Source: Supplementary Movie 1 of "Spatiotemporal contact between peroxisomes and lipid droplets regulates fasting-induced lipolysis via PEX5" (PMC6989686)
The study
The authors use C. elegans, cultured mouse adipocytes and mice to ask whether peroxisomes and lipid droplets, the organelles that store fat, have anything to do with each other when fat is broken down during fasting.

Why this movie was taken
It is live imaging of both organelles in differentiated 3T3-L1 adipocytes treated with forskolin, a drug that activates protein kinase A (PKA), a kinase also activated by fasting or hormonal stimulation. Red is mCherry-PTS1, a peroxisome marker expressed in the cells; green is BODIPY, a dye that stains lipid droplets. This is a single panel with the two channels merged; Movies 2 and 3 are described as the separate peroxisome and lipid droplet images. Live cells were kept at 37 °C with 10% CO2 in an OMX microscope. The file has 33 frames and no printed clock. The legend says "FSK treatment (2 h)", but not whether the movie spans those 2 h; the frame interval is not given. Scale bar 40 µm.

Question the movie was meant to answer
In forskolin-treated adipocytes, does the position of peroxisomes relative to lipid droplets change over time, and if so, how?

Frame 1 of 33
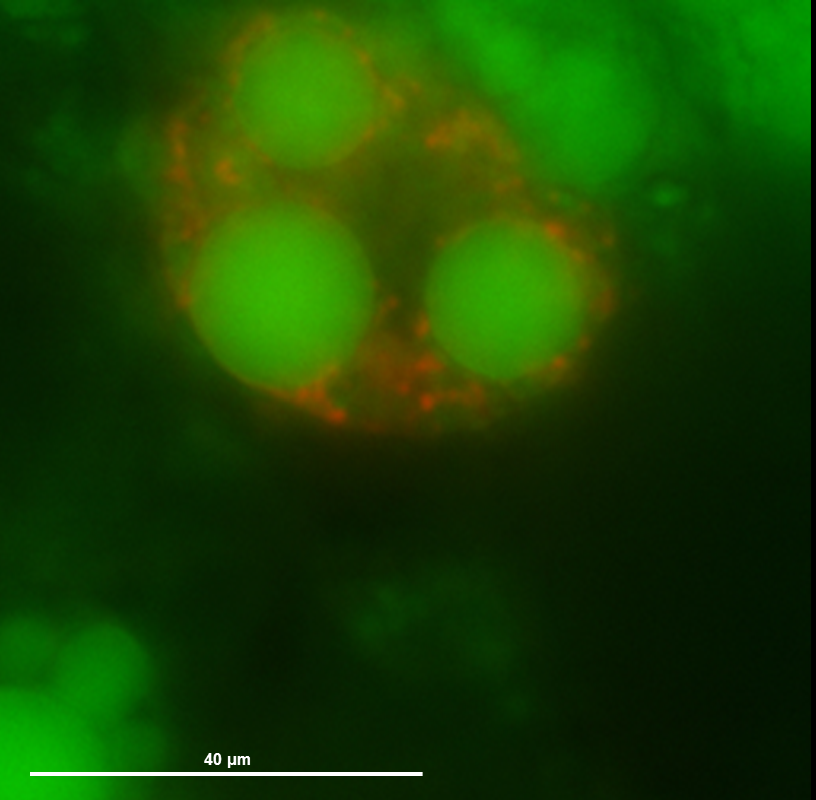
This fat cell stores triglyceride in three large lipid droplets, roughly 14 to 18 µm across and stained by BODIPY, which crowd its cytoplasm into thin rims and wedges. Its neighbours also hold BODIPY-stained fat but show no clear mCherry-PTS1, so probably only this cell expresses the marker. PTS1 is the targeting signal that carries proteins into the peroxisome matrix, so the mCherry puncta are import-competent peroxisomes.

In adipocytes generally, PKA phosphorylates perilipin and hormone-sensitive lipase, and ATGL begins hydrolysing triglyceride at the droplet surface. Lipases must reach that surface, and the fatty acids released there can be oxidised, partly in peroxisomes, or exported. Forskolin raises cAMP and so activates PKA without hormone; the experiment asks whether peroxisomes then change position relative to the droplets.

At this point the peroxisomes are unevenly spread. Many cluster in the cytoplasm between and below the two lower droplets and along the cell edge, while others already lie against droplet margins, so some proximity exists from the start. With so little cytoplasm, part of it may be simple crowding, and adjacency at this resolution does not prove membrane contact. The dim, puncta-poor region between the droplets may be the nucleus. How long forskolin has acted is unknown.

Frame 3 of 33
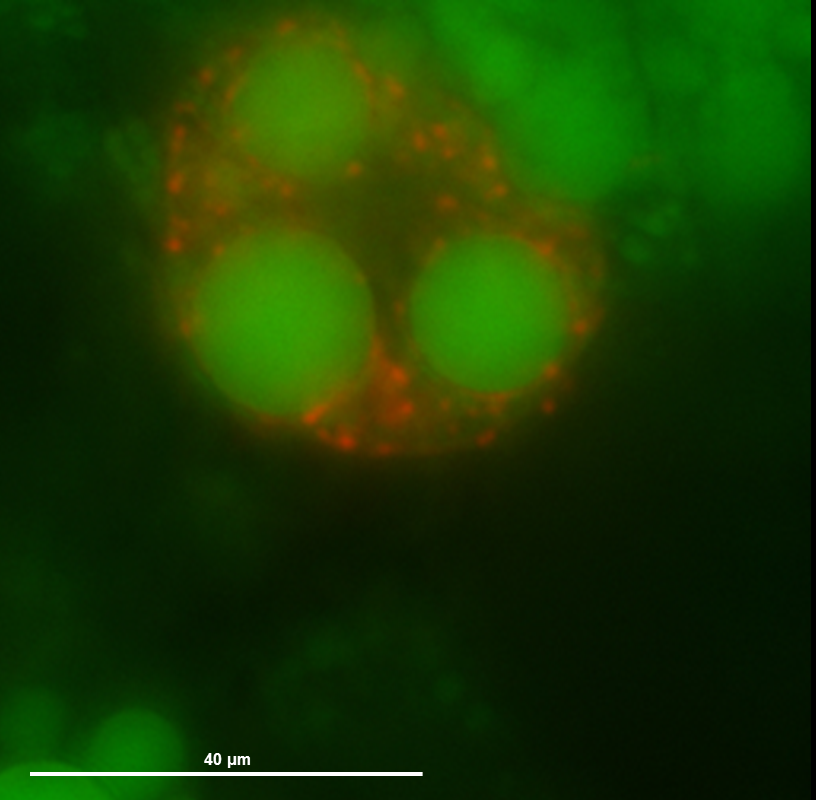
The peroxisomes are rearranging within the cytoplasm, but they show no net move onto the droplets yet. The blurred patch beside the upper right neighbour now resolves into separate puncta, and others are scattered around the top droplet and along the cell's left edge; part of this sharpening is probably a focus change. A dense group still fills the wedge between the two lower droplets, some against their margins and some at the cell edge.

The droplets themselves are mobile: the gap between the lower two has narrowed from about 5 to 3.5 µm, so some peroxisomes may come near fat simply because the space is closing. Both lower droplets keep their diameters, so lipolysis has not visibly shrunk them, and their slightly weaker BODIPY signal could be bleaching or focus rather than lost triglyceride. The lower left neighbour shifts several micrometres further than this cell, so the cells are moving relative to one another, and peroxisome positions are best judged against the droplets.

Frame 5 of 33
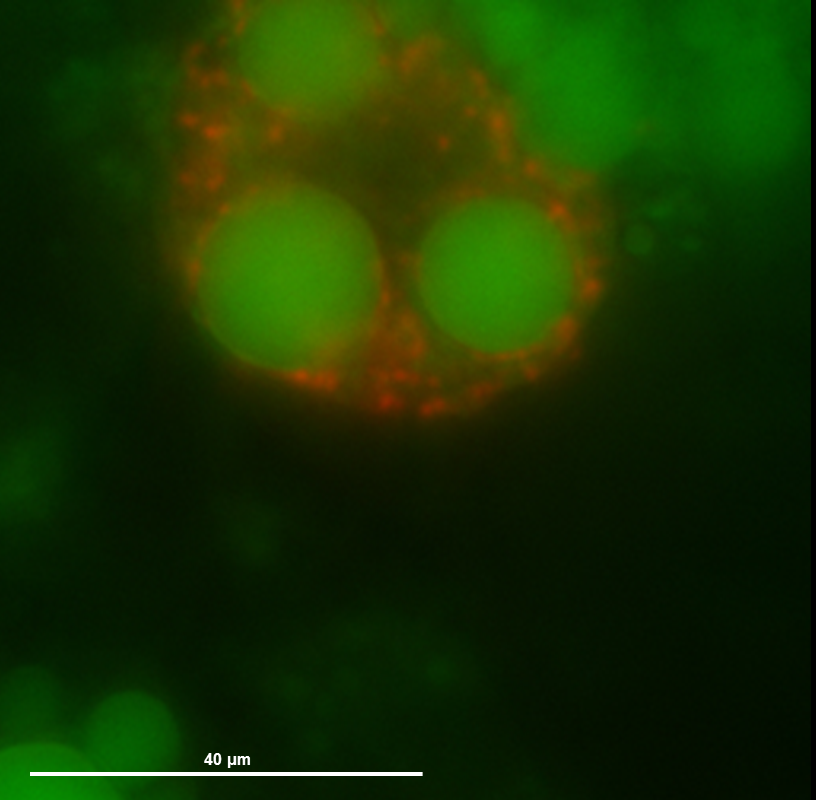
The peroxisomes keep reshuffling within the cytoplasm, but they still show no clear net gain at the fat surface. The dense mCherry-PTS1 clump in the wedge between the two lower droplets has loosened into smaller puncta. A short row now lies beneath the lower left droplet, and others line the outer and lower margins of the lower right one, where puncta were already close. Another group gathers along the left cell edge, away from the large droplets. Microtubule motors may be redistributing them, as in other mammalian cells, but at this sampling individual puncta cannot be followed and focus changes add uncertainty.

The whole cell has moved about 4 µm, twice as far as its lower left neighbour, and carries its organelles along. The gap between the lower droplets has stayed near 3.5 to 4 µm, so its earlier narrowing has not continued. Both keep their diameters, so any lipolysis has removed too little triglyceride to see. The dim central region remains nearly free of peroxisomes, which fits a nucleus.

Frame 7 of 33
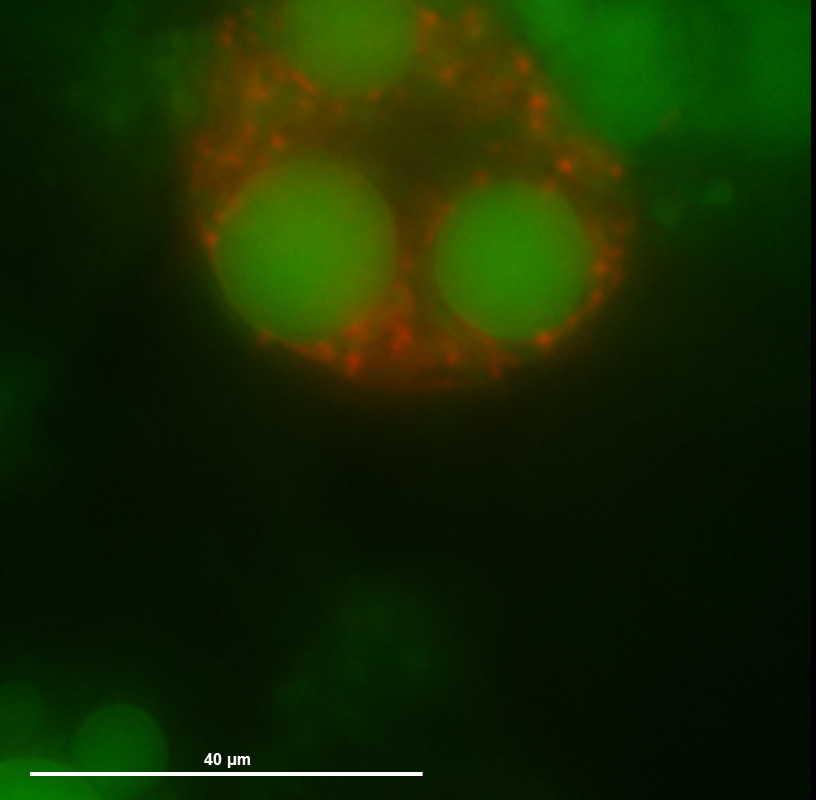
The peroxisomes continue to visit the fat surface without accumulating there clearly. A short mCherry-PTS1 streak, either one elongated peroxisome or several in a row, lay along the inner margin of the lower left droplet midway through this interval and is now gone, so that association was brief or the organelle left focus. More persistent is the row along the outer and lower margin of the lower right droplet. However, the cytoplasm there is only a thin rim, so confinement could hold peroxisomes close without tethering. In the wedge, fewer distinct puncta remain at the cell edge, and a cluster sits nearer the lower left droplet, a modest shift that focus could also produce.

The cell itself is still moving, now away from its lower left neighbour. Its top droplet slides about 2 to 3 µm relative to the lower pair, so internal rearrangement also changes which peroxisomes lie near fat. Droplet diameters show no clear loss of triglyceride.

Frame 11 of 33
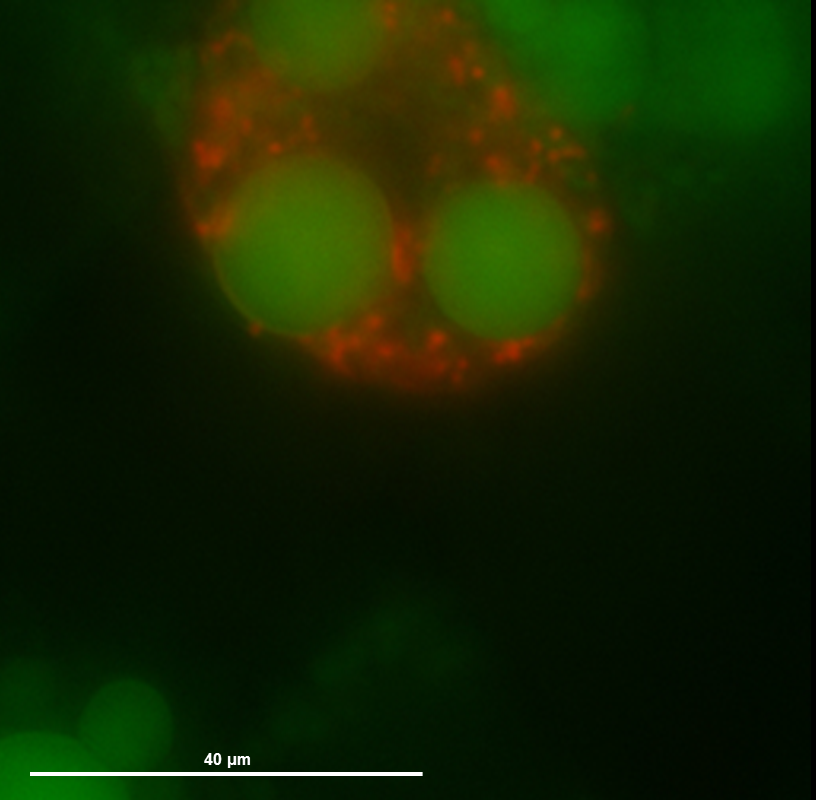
Peroxisomes have gathered in the narrow cytoplasmic channel between the two lower droplets, the first local gain near fat to build over several frames. At the start this channel held only faint mCherry-PTS1 signal. Separate puncta then appeared along the inner margins of both droplets, and they now form an elongated cluster about 4 to 5 µm long, closest to the lower left droplet. The channel narrowed only slightly, from about 4 to 3.3 µm, so closing space alone probably does not explain the gain. Transport from the wedge below, capture at the droplet surface or entry into focus could.

The gain is not cell-wide. Clusters remain at the left cell edge and in the wedge, and the row along the outer margin of the lower right droplet, which I called more persistent, has now thinned, so it too is turning over. Droplet diameters are unchanged, so any lipolysis remains too small to see, and the dimmer BODIPY could be bleaching.

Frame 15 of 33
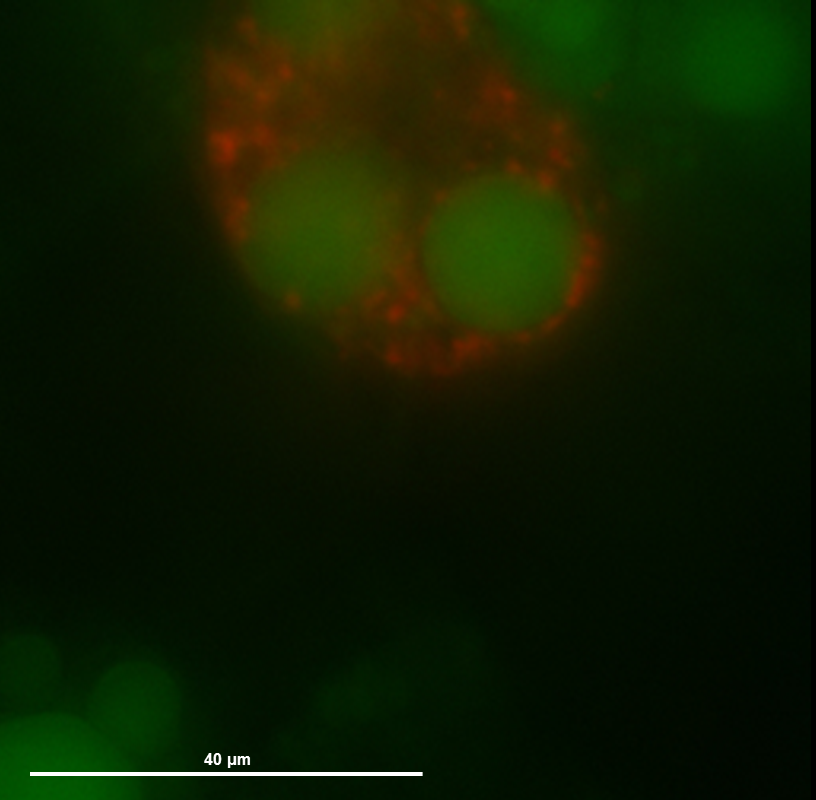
Peroxisomes have redistributed around the lower right droplet, and the channel gathering I reported did not last. That cluster broke into puncta on both sides of the channel, thinned to a strand closer to the right droplet, and is now mostly replaced by puncta at the channel's lower mouth. Meanwhile mCherry-PTS1 signal built along the right droplet's underside while its lower outer margin lay almost bare; the underside then thinned as the outer side filled, ending as a nearly continuous arc more than 10 µm long. Relative to the cell average, signal against this droplet is no higher than in frames 4 to 10, when a similar row lined it, so peroxisomes have returned to this margin rather than accumulated overall. Transport along microtubules followed by capture at the fat surface is possible, but the thin cytoplasmic rim could also confine them there.

The lower left droplet blurs and dims progressively while shifting slightly toward its partner, so it has probably moved out of the focal plane rather than lost triglyceride. Its peroxisome contacts can no longer be judged well, and clusters along the left cell edge remain. The right droplet stays sharp at about 16 µm and has not shrunk.

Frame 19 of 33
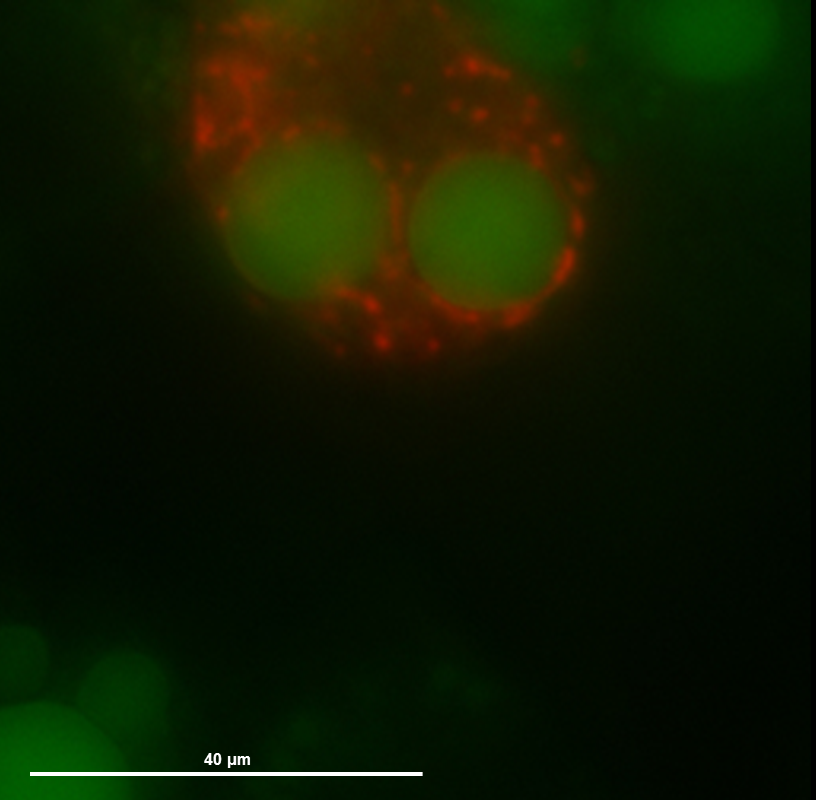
Peroxisomes now border the lower right droplet more fully than at any earlier point, though clusters along the left cell edge show that recruitment is incomplete. mCherry-PTS1 signal that lay scattered in the wedge builds into a row against this droplet's lower inner margin, while the arc on its outer side breaks into puncta but persists. Signal within 1.5 µm of the droplet reaches about 1.24 times the cell average, up from about 1.1 at frame 15, so the gain exceeds the general brightening of the cell, which is probably focus. This fits transport followed by retention at the fat surface, although contact is not resolved.

The left droplet returns closer to focus and regains BODIPY signal, so its dimming was at least partly defocus. It is about 17 µm wide, over 1 µm narrower than at frame 11, which could be a section away from its equator or some fat loss. Puncta along its upper and lower inner margins are probably partly revealed rather than newly arrived, and signal around it is no higher than earlier. A strand about 6 µm long reappears in the channel, now only about 2 µm wide, so confinement could align these peroxisomes beside both droplets. The right droplet still measures about 16 µm.

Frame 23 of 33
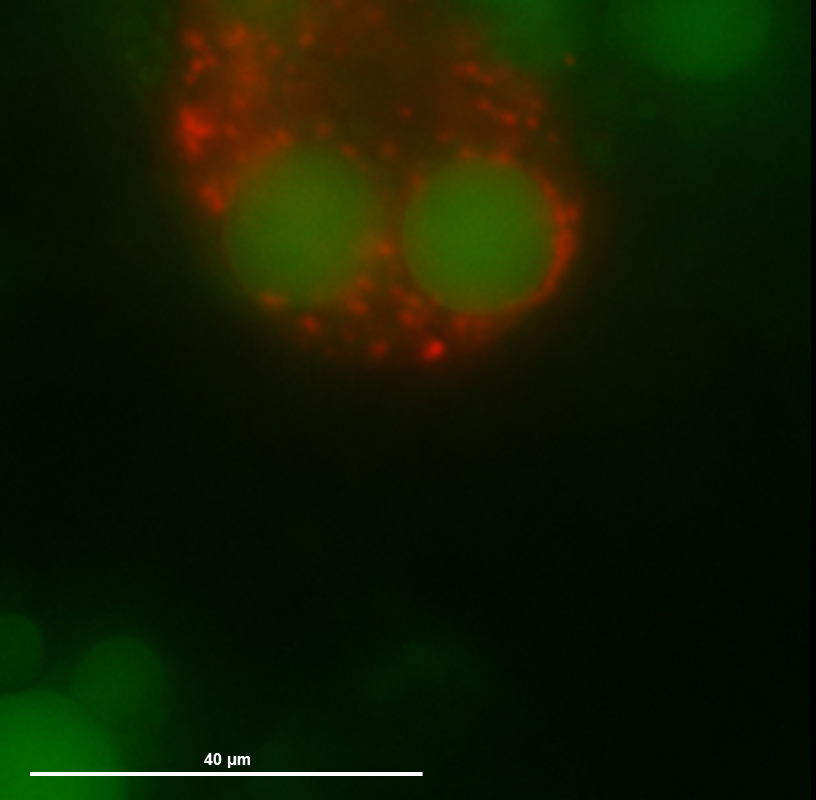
Peroxisomes shift around the lower right droplet, from its underside to its outer side, so the association is dynamic but not lost. The row along its lower inner margin loosens as mCherry-PTS1 puncta spread through the wedge, while the outer side gains and ends as a denser band. Total signal against the droplet holds at about 1.25 times the cell average, so loss on one side is balanced by gain on the other. The droplet stays sharp, making focus a weaker explanation; sliding along the surface or exchange with nearby peroxisomes could each produce the shift. At the nearby cell edge, a punctum about 4 to 5 µm from the droplet brightens and briefly looks double, suggesting that peroxisomes also cluster away from fat.

The channel strand splits into puncta that shift toward the upper mouth; the upper part then clears, leaving a bright punctum lower down. The channel keeps about as much signal as before, so its peroxisomes rearrange rather than leave, and its narrow width could still confine them. The outer band could reflect tethering, trapping in the thin rim, or both. The right droplet's width changes only from about 16.0 to 15.7 µm, too little to call fat loss.

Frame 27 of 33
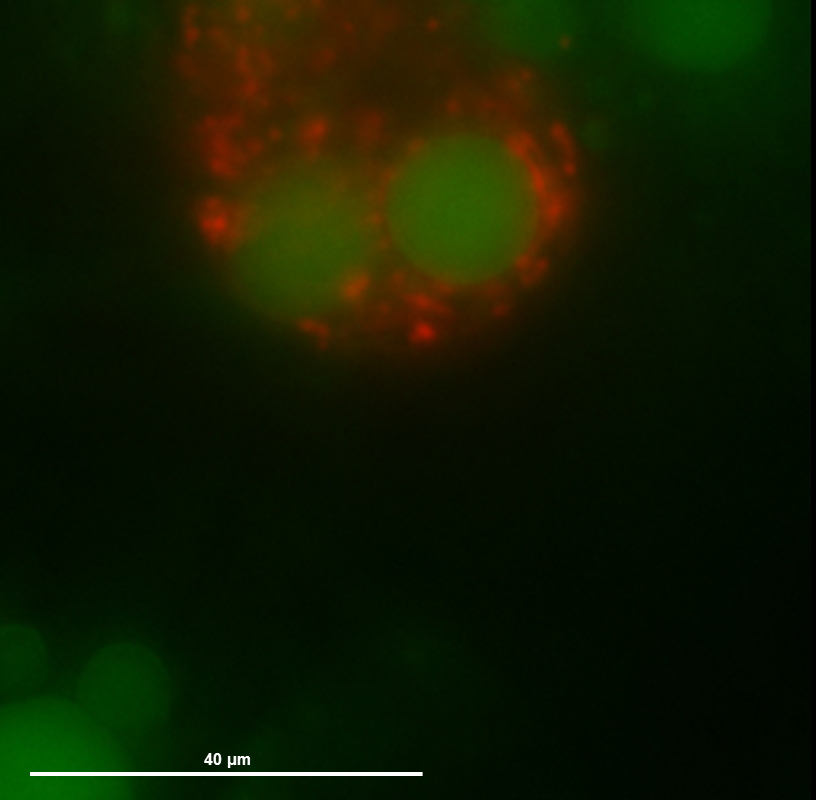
Some peroxisomes appear to stay with the lower right droplet even as its surroundings open up, while others are left behind. The mCherry-PTS1 band on its outer side first condenses, then extends toward the upper outer margin and splits into a row that still follows the fat surface and a second strand nearer the cell edge. Meanwhile the droplet moves about 3 µm toward the cell interior, widening the outer rim from about 4 to 6 µm. Trapping alone should loosen here, so the inner row favours attachment or local retention, whereas the outer strand suggests that part of the earlier band was merely confined. Contact remains unresolved.

The lower left droplet shifts the opposite way, blurring and dimming as before, so defocus is likelier than fat loss. A cluster persists near its lower inner margin, but overlap with the blurred droplet prevents judging contact. The row beneath the right droplet does not stably re-form, and peroxisomes still cluster at the cell edge, so association remains partial. The right droplet, still sharp, now measures about 15.3 µm against 16.0 at frame 19. This small narrowing could be the first fat loss, or an optical section slightly off its equator as it moves.

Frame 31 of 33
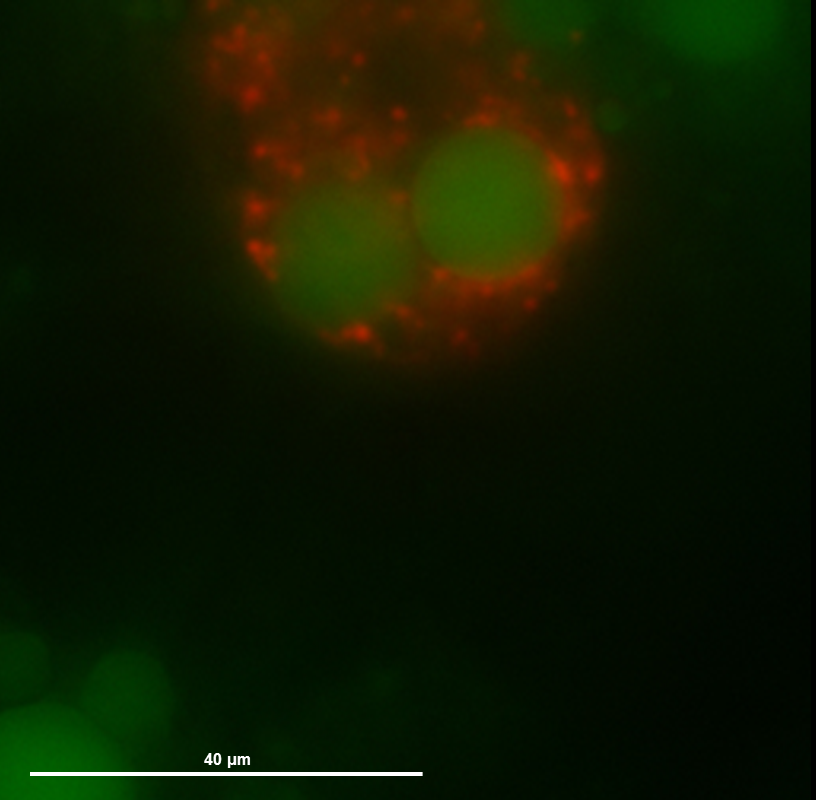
Peroxisomes build an association along the underside of the lower right droplet that, unlike the earlier rows there, lasts several frames. The scattered mCherry-PTS1 puncta in the wedge first gather below the fat, then become a smooth crescent against it, which ends as an arc about 10 µm long with distinct puncta, while the bright cluster at the nearby cell edge fades. The wedge is still about 7 µm deep, so confinement explains this poorly. Transport and local capture are likelier, though peroxisomes curving under the droplet out of focus could add to the smooth signal.

Puncta also appear along this droplet's upper margin, and the two outer strands persist, the inner one brightest at the upper outer margin. Bright signal now lines about 60% of the droplet's outline, up from about 50% at frame 27, the fullest association so far. The lower left droplet stays blurred and moves together with its partner, so the space between them hardly changes, yet few peroxisomes remain in it; a narrow gap alone does not hold them. Clusters remain beside its outer edge and below it, where contact is uncertain. The right droplet keeps the width of about 15.5 µm it had reached, so the association grows here without further fat loss.

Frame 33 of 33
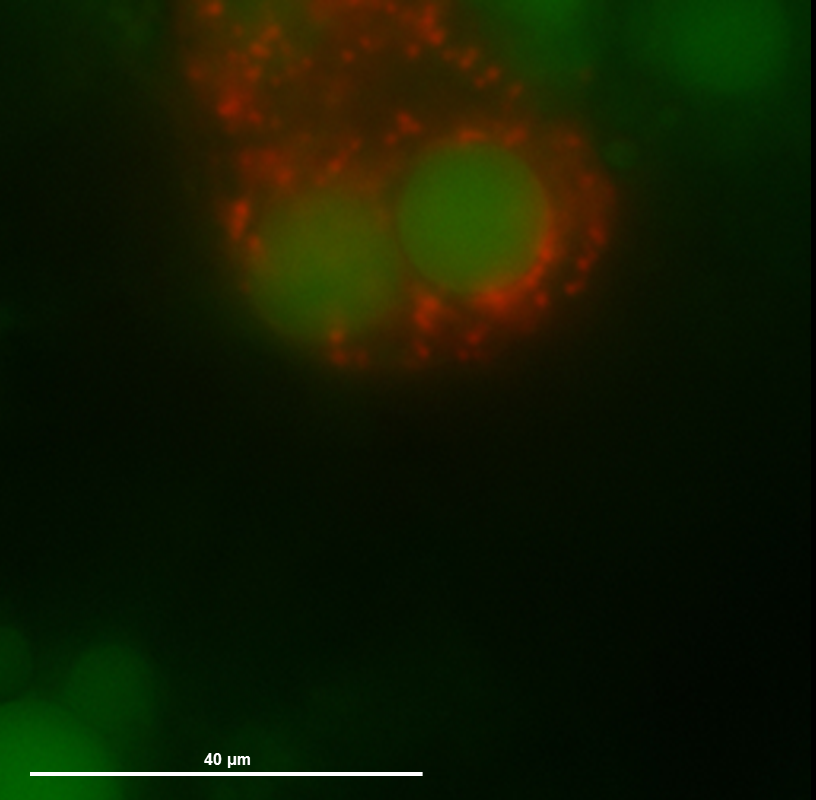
Peroxisomes end the movie still gathered at the lower right droplet, but the association shifts around its surface. The mCherry-PTS1 crescent moves from the underside toward the lower outer margin, becoming a thick band that breaks into puncta higher up. The upper outer margin, which carried a thin streak one frame earlier, largely clears. Meanwhile the rim between fat and the outer strand widens from about 3.5 to 5.5 µm. The inner band nevertheless stays beside the droplet, which favours local retention over crowding, though droplet rotation or tilt could also reposition it.

Other peroxisomes remain away from fat, in the wedge, at the cell edges and in a chain bordering the dim, probable nucleus; that chain may have come into focus. The lower left droplet remains too blurred to judge contact.

Overall, peroxisomes gather at one droplet in a dynamic, partial way: bright signal lines nearly half of its outline now, against under a third at frame 1. The droplet measures about 15.3 µm, slightly below its initial 16.1, which is too small a change to separate fat loss from focus. Without an untreated control this movie cannot attribute the gathering to PKA.

